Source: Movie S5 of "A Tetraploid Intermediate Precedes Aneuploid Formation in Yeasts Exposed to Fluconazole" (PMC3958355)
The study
The authors expose growing yeast-form cells of the fungal pathogen Candida albicans, normally diploid, to the antifungal fluconazole, which blocks ergosterol synthesis, and use flow cytometry and live microscopy to follow budding, the spindle and the nuclear cycle.

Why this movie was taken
It follows cells during drug exposure (10 µg/ml in the medium flowing through a microfluidic chamber, by the time-lapse methods). Left panel: transmitted light, showing cell outlines and buds. Right panel: the same field in fluorescence, with Nop1-RFP (red) marking the nucleolus, used as a stand-in for the nucleus, and Tub1-GFP (green) marking microtubules, so spindles. The methods give 5 min between time points and five z-planes 0.5 µm apart, with a 100× objective; whether every time point is in the file is not stated. No clock or scale bar is visible in the frames supplied.

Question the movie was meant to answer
In a cell growing in fluconazole, how do budding, cell separation, spindle behaviour and nucleolar division proceed, and where do the nucleoli end up?

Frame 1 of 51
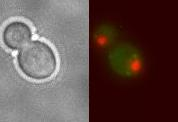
A Candida albicans mother and its large daughter bud have apparently just finished dividing their nucleus but still sit joined at the neck. Each holds one compact Nop1 focus, the mother's lying toward the end away from the neck, and no Tub1 bar links them. The anaphase spindle has therefore probably already disassembled, leaving tubulin mostly diffuse in the cytoplasm; the faint Tub1 specks beside the mother's nucleolus could be spindle pole bodies or short cytoplasmic microtubules. Transmitted light cannot show whether a septum has closed the neck.

In normal yeast-form growth, one bud emerges per cycle, a short spindle forms inside the intact nucleus, and anaphase elongation through the neck delivers one chromosome set and part of the nucleolus to each side. Mitotic exit then triggers cytokinesis, and enzymes digest the septum so the cells part before or as they bud again. Nop1 reports nucleolar position, so it stands in for the nucleus but does not count chromosomes.

Fluconazole inhibits Erg11, depleting ergosterol and letting abnormal sterols enter membranes. The experiment asks whether budding, separation and spindle cycles stay coupled under that stress. So far the pair looks ordinary, with one nucleolus per compartment; the test is whether they separate before the next cycle.

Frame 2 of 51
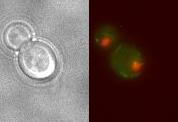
The pair is still in the interval between nuclear divisions, with one nucleolus per compartment and no new bud. Mother and daughter remain attached, but a curved boundary now shows across the neck, where the earlier view looked open. It probably marks a septum, which would make these two closed compartments that have not parted. The focal plane has shifted, though, so the septum may already have been there, or the line may be the mother's overlapping edge.

Tub1 still forms no bar within or between the nucleoli, supporting the idea that the last spindle has disassembled. Faint short Tub1 streaks lie near the mother's cortex, by the neck and at the far side, and a speck sits at the daughter's edge. These are probably cytoplasmic microtubules, which in budding yeasts help position the nucleus. The daughter's nucleolus sits slightly further inward, a small shift that fits ordinary nuclear repositioning after mitosis. Nothing yet distinguishes a drug effect from a normal delay before separation.

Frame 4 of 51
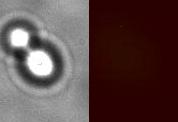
Mother and daughter are probably still between nuclear divisions and rebuilding their interphase microtubule arrays. Early in this interval a compact Tub1 focus appeared over the mother's nucleolus, with a thin streak running from it toward the cell interior, and the speck at the daughter's outer edge brightened. These are probably spindle pole bodies, which in yeasts nucleate the cytoplasmic microtubules that position the nucleus. The daughter's arrangement, Tub1 at the far cortex and nucleolus nearer the neck, fits a pole body that led the nucleus into the bud with the nucleolus trailing. A very short new spindle in the mother is possible, but no bar was resolved.

The curved line I took as a probable septum was not evident in that later view, so closure of the neck remains unproven. The cells are now far out of focus, which accounts for the lost Nop1 and Tub1 signals; it is not evidence of nucleolar or microtubule breakdown. The pair remains attached, with no new bud detectable.

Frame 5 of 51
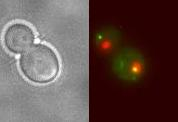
Both compartments have kept an intact nucleolus and a microtubule-organizing focus, consistent with a completed nuclear division and an interphase-like state. With the pair back in focus, one compact Nop1 body reappears in each cell, confirming that the earlier signal loss was optical.

Each nucleolus now has its own compact Tub1 focus: at the daughter's outer side, with the nucleolus nearer the neck, and overlapping the nucleolus in the mother. These are probably spindle pole bodies, one inherited by each nucleus. In budding yeasts the pole body usually sits across the nucleus from the nucleolus, so the mother's overlap may mean her nucleus is viewed along that axis. Her brighter focus could also be a duplicated pole body or a very short spindle seen end-on, but no bar is resolved. The faint Tub1 streak deeper in her cytoplasm is probably a cytoplasmic microtubule.

No new bud is detectable, and the pair remains joined without a clear septum.

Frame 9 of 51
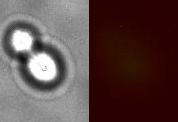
Mother and daughter are probably assembling their next spindles one after the other. The mother's Tub1 focus nearly doubled in total signal in the first view of this interval and then kept that level; the daughter's did the same two views later. Tubulin gathering at the poles this way suggests that short spindles may already be forming, but both foci are still too compact to resolve as bars. In wild-type C. albicans the poles of a metaphase spindle are only about 0.9 µm apart (PMC6854041), so an unresolved spot does not rule out a spindle.

The mother's focus stayed over her nucleolus, then lay beside it on the side facing the cell interior, which supports the reading that the overlap came from viewing one structure above another. The nucleus may have rotated, or its pole body moved, as cytoplasmic microtubules pulled on it. The daughter's focus held its place beyond her nucleolus and last looked slightly elongated. Each Nop1 body stayed single.

A curved boundary at the neck reappeared, making a septum more likely, though cell overlap remains possible. The pair is still attached without a visible new bud. Severe defocus now hides both markers, so it says nothing about their loss.

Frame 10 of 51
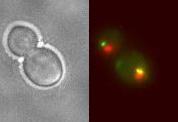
The mother may be starting to organize her next spindle while still attached to her daughter. Back in focus, her Tub1 signal is bright and slightly elongated, perhaps two-lobed, along the edge of her single Nop1 body. This fits duplicated spindle pole bodies or a very short spindle, though a stub of cytoplasmic microtubule is not excluded. The daughter's Tub1 focus is smaller and still lies on the outer side of her nucleolus. If the difference is real, the mother is probably ahead, as larger mothers often are in budding yeasts.

Neither cell shows a new bud. Budding normally comes before or alongside spindle assembly, so a persistent bar without a bud would suggest that the two had become uncoupled. One view cannot establish that.

A faint Tub1 patch persists near the mother's neck-side cortex, probably cytoplasmic microtubules. A pale line again crosses the neck, strengthening the case for a septum, yet the cells have not separated.

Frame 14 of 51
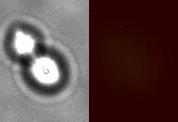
The daughter has begun polarized growth while still attached to its mother, probably the first sign of a new bud. Its rounded wall drew out into a blunt point at the end away from the neck over several successive views, and the point persists in outline even now that the cells are badly defocused. In budding yeasts, Cdc42 and actin direct secretion to one such site. The daughter's Tub1 stayed a single compact focus beside its undivided nucleolus, but that focus had already brightened before the wall began to point. A spindle too short to resolve could therefore have preceded or accompanied polarization, and the order in the daughter is not settled.

The mother's short Tub1 bar persisted while swinging to point from the nucleolar edge toward the cell interior. That favours a short spindle, although a cytoplasmic microtubule stub remains possible. She has no visible bud, unless one lies above or below her. The clear difference between the two is growth: both have gathered Tub1 at the nucleus, but only the daughter has picked a site. The daughter seems to be entering a new budding cycle before separation.

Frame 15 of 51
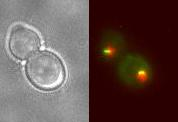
Both still-attached cells may now hold short spindles, which would mean mother and daughter are entering another nuclear cycle nearly together. With focus restored, the daughter's compact Tub1 focus has become a short bar, running from the edge of her nucleolus toward the side wall. The mother's bright Tub1 bar persists but now lies across the inward-facing edge of her nucleolus, so it has pivoted again. A pair of separated spindle pole bodies would explain each bar, though a cytoplasmic microtubule stub is still possible, especially in the daughter. Each Nop1 body remains single, so neither nucleolus has divided.

The daughter's far end is still tapered but has no constricted neck, making polarized growth more secure than a true bud. Her bar does not point toward that end, so any spindle is not yet aligned with it. The mother's bright crescent beside her far wall could reflect an overlapping bud, but refraction alone could produce it.

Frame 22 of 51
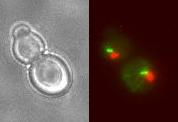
The daughter has turned its polarized tip into a true bud while still joined to its mother, so a third compartment is forming before the first two have separated. An indentation now sets off a small rounded bud at the daughter's far end; sharper focus helps reveal it, so constriction may have begun slightly earlier.

Both cells have kept a short Tub1 bar throughout, which makes pre-anaphase spindles more likely than passing microtubule stubs. The mother's bar swung from lying across her nucleolus's edge to projecting from it into the cell interior, while the daughter's stayed beyond its nucleolus and still does not point into the bud. Neither bar shows clear sustained lengthening and each Nop1 body remains single, so anaphase is not evident.

The mother still shows no outlined bud. Her spindle may therefore be advancing without one of her own, although the bright crescent inside her wall, probably refraction, could hide a bud above or below her.

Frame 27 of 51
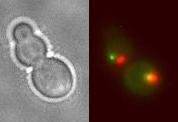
Both attached cells are probably holding their nuclei before anaphase while the daughter's bud enlarges. That bud is now a rounder lobe above a clearer constriction, so secretion still feeds this site, and the three compartments remain joined.

The mother kept a short Tub1 bar projecting from her nucleolus through most of the interval, pivoting without sustained lengthening. It has now become a compact spot overlapping Nop1. The spindle has probably tipped toward end-on view; blur may contribute, though the bar stayed resolved at a similar focus earlier. Spindle collapse is possible, but one view cannot show it. The daughter's shorter bar has likewise shrunk to a dot toward her side wall, still not directed at the bud. Neither nucleolus has divided.

The crescent inside the mother's wall fades and returns with focus, favouring refraction over a hidden bud. She therefore still seems to carry a spindle without a bud, though one directly above or below her is not excluded.

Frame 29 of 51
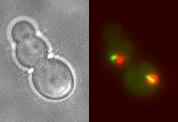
Both spindles have probably stayed assembled and short, still waiting before anaphase. The mother's Tub1 spot has resolved again into a thin, straight bar along the inward-facing edge of her nucleolus, partly overlapping it. The daughter's dot is again a short bar between her nucleolus and side wall. This argues against the spindle collapse I left open earlier: tipping toward end-on view or blur better explains the compact spots, although rapid disassembly and regrowth cannot be strictly excluded. The brief Tub1 loss in between coincided with defocus.

Each Nop1 body remains single, so neither nucleolus has divided. The daughter's bud looks somewhat larger and broader, consistent with continued secretion there, though sharper focus adds to the apparent difference. Her spindle has neither moved to the bud neck nor aligned through it, as it normally would before or during anaphase in budding yeasts. The mother still shows no outlined bud, and all three compartments remain joined.

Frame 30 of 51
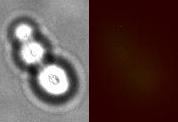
Mother, daughter and the daughter's bud remain joined as a three-compartment chain, and nothing shows that the nuclear cycle has moved on. Severe defocus has erased both Nop1 foci and both Tub1 bars, leaving only a faint haze over the mother and daughter, as in earlier defocused views after which the markers returned. This is therefore not evidence of spindle disassembly or nucleolar breakdown, but an anaphase beginning now would also be hidden.

The outline still carries some information: both constrictions persist, so no compartment has detached, and the mother shows no additional lobe at her side. The apparent gaps between the compartments are optical and do not show that septa have closed. The last resolved state, short spindles beside undivided nucleoli with a bud only on the daughter, remains the best working picture until focus returns.

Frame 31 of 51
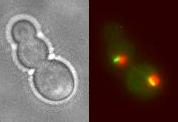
Both cells are still holding short spindles beside undivided nucleoli, so anaphase did not begin unseen during the defocus. The mother's Tub1 bar again lies along the inward-facing edge of her Nop1 body, and the daughter's runs from her nucleolus toward the side wall, much as before the blur. The markers' return confirms that their loss was optical.

The daughter's bud is now a large, rounded lobe with a broad neck, and faint diffuse Tub1 reaches into it, as expected if it shares her cytoplasm. It holds no Nop1 focus, and her spindle still neither enters nor points at its neck. This long short-spindle stage, with the bud growing all the while, is ordinary for the species: untreated C. albicans also carries a compact, freely pivoting spindle until its bud is nearly cell-sized, and wild-type yeast cells take about 80 min from spindle formation to anaphase (PMC6854041). The wait alone therefore needs neither a checkpoint arrest nor a drug delay to explain it.

The mother is the unusual cell, because she still has a spindle but no outlined bud. No distinct septum is visible between her and the daughter, so whether their cytoplasms are separated remains open.

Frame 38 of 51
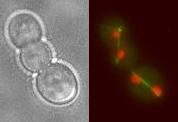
Mother and daughter have entered anaphase almost together, but only the daughter is sending a nucleolus into a bud. Both spindles were still short early in the interval; two views later the mother's had lengthened nearly fourfold and spanned almost her whole body, while the daughter's had roughly doubled and turned along the bud axis. The daughter's Nop1 parted first, between herself and a bud that has now reached about her own size. The mother's nucleolus stretched along her spindle and resolved into two bodies one view later, both still inside her. She is therefore probably becoming binucleate, having run a nuclear cycle without an outlined bud to receive the second set.

The near-synchrony suggests a shared cell-cycle signal. For one view a faint Tub1 streak ran from the mother's neck-side pole across the old neck and into the daughter without a visible break, as a cytoplasmic microtubule would through an open neck, although two microtubules meeting there in projection could look the same. In C. albicans mutants that fail cytokinesis and bud again, three-cell chains do share one cytoplasm (PMC5797091). The mother may thus be treating her unseparated daughter as a bud. Both thin Tub1 spindles persist, so mitotic exit is not yet evident, and all three compartments remain joined.

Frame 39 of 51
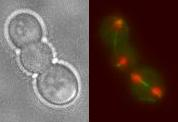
The daughter's nucleus has completed most of its anaphase B, while the mother's spindle is probably starting to come apart. The daughter's two Nop1 bodies nearly doubled their separation in one step: one moved deep into the bud and the other back toward the mother's neck. Tub1 between them is now thin, faint and slightly bowed, as expected when antiparallel microtubules slide apart until few remain at the midzone. Tub1 spots beyond or over the nucleoli probably mark the poles.

The mother's two Nop1 bodies barely moved, and her Tub1 line has shrunk to a short, dim segment between them. This fits midzone breakdown at mitotic exit, although part of the spindle may have left focus. A faint new Tub1 streak along her cortex is probably a cytoplasmic microtubule.

Four nucleoli now occupy three joined compartments: one in the bud, one in the daughter and two in the mother, who still has no outlined bud. This strengthens the binucleate reading.

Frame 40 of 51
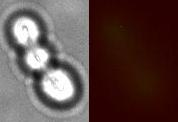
The three compartments remain joined as their nuclei pass through late anaphase or mitotic exit, but this view cannot show how far either division has gone. Severe defocus has hidden all four Nop1 bodies and both Tub1 spindles, leaving only a faint haze over the bud and mother. As in the earlier blurred views, this is probably optical loss, not evidence of nucleolar breakdown or spindle disassembly.

Both constrictions persist in the outline, so neither the bud nor the original daughter has detached, and the mother still shows no bud at her side. The pale bridges between compartments cannot show whether the necks are open or septated.

The last resolved arrangement therefore stands: one nucleolus each in bud and daughter, and two in the mother. When focus returns, loss of the interpolar Tub1 lines would support mitotic exit. The mother's two nucleoli staying inside her would support lasting binucleation, whereas one crossing the old neck would argue against it.

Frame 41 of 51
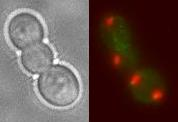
All three compartments have probably left mitosis, or nearly so, without parting. With focus restored, no interpolar Tub1 line is resolved in either division and tubulin is mostly diffuse, meeting the test I set for spindle disassembly. Small Tub1 specks beside the mother's nucleoli are probably spindle pole bodies.

The four Nop1 bodies are compact and apart: one at the bud's far end, one near the daughter's side wall and two in the mother, one close to the old neck and one toward her opposite side. Neither of hers has crossed into the daughter, so the mother has probably become binucleate, although Nop1 cannot count chromosomes.

Diffuse Tub1 runs continuously from bud to daughter, concentrated at their neck where a midzone remnant or cytoplasmic microtubules could lie; this neck is probably still open. Tub1 dims at the mother–daughter neck, but it has done so all along, and an untreated cell shows a similar dip at a neck its nucleus is still passing through, so the dip is no evidence of closure. A shared cytoplasm would also explain why the mother's spindle broke down with neither pole in a bud: in binucleate S. cerevisiae, one spindle entering the bud releases a mispositioned spindle from mitosis as well (PMC4887205).

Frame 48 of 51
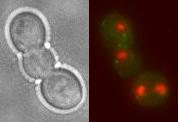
The three joined compartments have probably settled into interphase, with the mother retaining both products of her division. Her two Nop1 bodies have drawn somewhat closer and swung from the old neck axis to lie side by side, with none crossing into the daughter, which strengthens the case for lasting binucleation. The bud's nucleolus moved inward from its far end, and the daughter's moved up beside the bud neck. Once spindles stop holding sister nuclei apart, cytoplasmic microtubules and nuclear relaxation probably allow this repositioning.

Early in the interval a thin Tub1 line ran from the daughter's nucleolus through the bud neck and into the bud, and a brighter streak gathered at that neck later. The line may have been the last of the daughter's spindle or a cytoplasmic bundle; either way that neck was still open just after mitosis. Similar short streaks came and went beside the mother's nucleoli. Only small specks remain now, and no new spindle is evident. A pale boundary has appeared across the bud neck, so it may since have septated. Diffuse Tub1 is brighter in the bud than in the daughter, but the bud is now the thicker cell, so this is weak support. Nothing has detached. If the mother's two nuclei enter another cycle together, their spindles could mix chromosome sets, but that is not shown here.

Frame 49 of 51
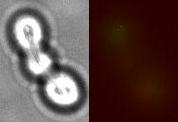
The three compartments are still joined in a chain, and nothing visible shows that any has started a new bud or nuclear cycle. Severe defocus has hidden all four Nop1 bodies and left only a dim Tub1 haze over the bud and the mother. The same loss has reversed each time focus returned, so it is probably optical and does not indicate nucleolar breakdown. A new spindle would also be hidden.

Both constrictions persist in the outline, so bud, daughter and mother have not detached even though their nuclei divided several views ago. That fits a delay or failure in separation, but the possible septum at the bud neck cannot be checked here. The two dark marks inside the mother are probably refraction and should not be read as her two nuclei. The last resolved arrangement stands: one nucleolus each in bud and daughter, and two in the mother, who still shows no bud at her side.

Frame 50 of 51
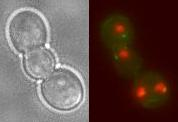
The mother now probably holds two separate interphase nuclei, each with its own microtubule-organizing centre. With focus back, her two Nop1 bodies lie apart, side by side, and each carries a compact Tub1 focus: one overlaps its nucleolus and the other sits at the outer edge. Their pairing with probable spindle pole bodies strengthens the binucleate reading beyond nucleolus counting alone, although neither chromosomes nor nuclear envelopes are labelled. Faint Tub1 streaks toward her far wall are probably cytoplasmic microtubules.

The bud and daughter each keep one nucleolus with a nearby Tub1 focus. The bud's focus faces the neck, so its nucleus has probably rotated since anaphase, when that pole should have led into the bud. No Tub1 bar is resolved in any compartment, so none has visibly built another spindle.

A boundary again marks the bud neck, which would fit septation without separation. The difference in diffuse Tub1 across it adds little, because the bud is now thicker than the daughter. All three compartments remain attached, and no new bud is visible.

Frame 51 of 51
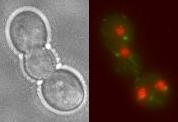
The chain ends the movie in probable interphase, with four nucleoli in three unseparated compartments: one each in bud and daughter, and two in the mother. Cytoplasmic microtubules are probably still rearranging: faint Tub1 now runs from beside the daughter's nucleolus toward the old neck, specks appear at the bud's far cortex, and a weak patch lies between the mother's nucleoli. Continuity across the old neck is not resolved.

Bud and daughter each keep a compact Tub1 focus without a spindle bar. In the mother, one focus still edges its nucleolus, but the other is hard to separate from Nop1, so her two-pole-body reading is less secure than I stated. The bud-neck boundary is also fainter, leaving septation possible but unproven.

Over the movie, nuclear division continued while separation failed and the mother divided her nucleus without a visible bud. If both her nuclei later build spindles together, her chromosome number could change; no such division is shown, and without an untreated control this movie alone cannot assign the cause to fluconazole.

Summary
Times assume one frame per 5 minutes from frame 1; if time points were omitted, intervals are longer. A Candida mother and daughter start joined (0 min), each with one Nop1 body and no spindle. Normally one bud receives one product of each nuclear division, and the cells then part. Here they stayed attached. The mother's Tub1 focus brightened at about 25 min and was a probable short spindle by 45 min; the daughter's brightened at about 35 min and was a bar by 70 min. The daughter polarized from about 50 min and had a true bud by 105 min, while the mother showed none. Both spindles stayed short until at least 155 min as the bud enlarged. By 165 min both were elongating: the daughter's passed into her bud, while the mother's, nearly four times longer, spanned her own body. The mother's interpolar Tub1 was gone by 200 min; a thin Tub1 line still crossed the bud neck at 205 min. At 250 min three joined compartments held four nucleoli: one in the bud, one in the daughter and two in the mother.

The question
This movie answers the question clearly for nucleolar fate and partly for the rest. Budding and nuclear division uncoupled in the mother: she ran a spindle cycle without a visible bud (frames 10–41) and kept both nucleoli apart (41, 48, 50, 51). The daughter budded before separating and divided into her bud (22–39). The short-spindle stage itself was not clearly abnormal: wild-type cells take about 80 min from spindle formation to anaphase (PMC6854041), and the study's untreated cell kept a compact spindle for about 25 frames. Neither neck came apart by frame 51. Septum closure is unresolved, a hidden bud above or below the mother is unlikely but not excluded, and defocused views such as frame 40 carry no marker information. Nop1 does not count chromosomes, no later division is shown, and one chain cannot assign the cause to fluconazole.

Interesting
First, mother and daughter entered anaphase within about 10 min of each other (32–34), and for one view a Tub1 streak appeared to cross their old neck (35). A second chain from the same study also started its two anaphases within a few frames. C. albicans mutants that fail cytokinesis form such chains with a shared cytoplasm (PMC5797091), so a common signal is likelier than chance; confidence is moderate. Photoactivating a cytoplasmic protein in one cell would test neck continuity.

Second, the mother's spindle broke down although neither pole entered a bud (39–41). The spindle position checkpoint normally holds such cells in late anaphase, but in binucleate S. cerevisiae one pole entering the bud lets a mispositioned spindle exit too (PMC4887205). The daughter's spindle may have done this for the mother through an open neck; a weak checkpoint or leaky escape is the alternative. Confidence is moderate. Ablating the daughter's spindle and imaging Cdc14 would separate them.

Third, only the daughter polarized, and her bud ended larger than she did (11–51); the mother of the second chain likewise built a spindle without an outlined bud. The daughter may capture the pair's growth machinery. The asymmetry is clear, its cause speculative. In that second chain the mother's two nucleoli soon came back together, so lasting binucleation is one outcome, not the rule. A Cdc42-GTP reporter, with and without drug, would show whether the mother ever establishes a site.

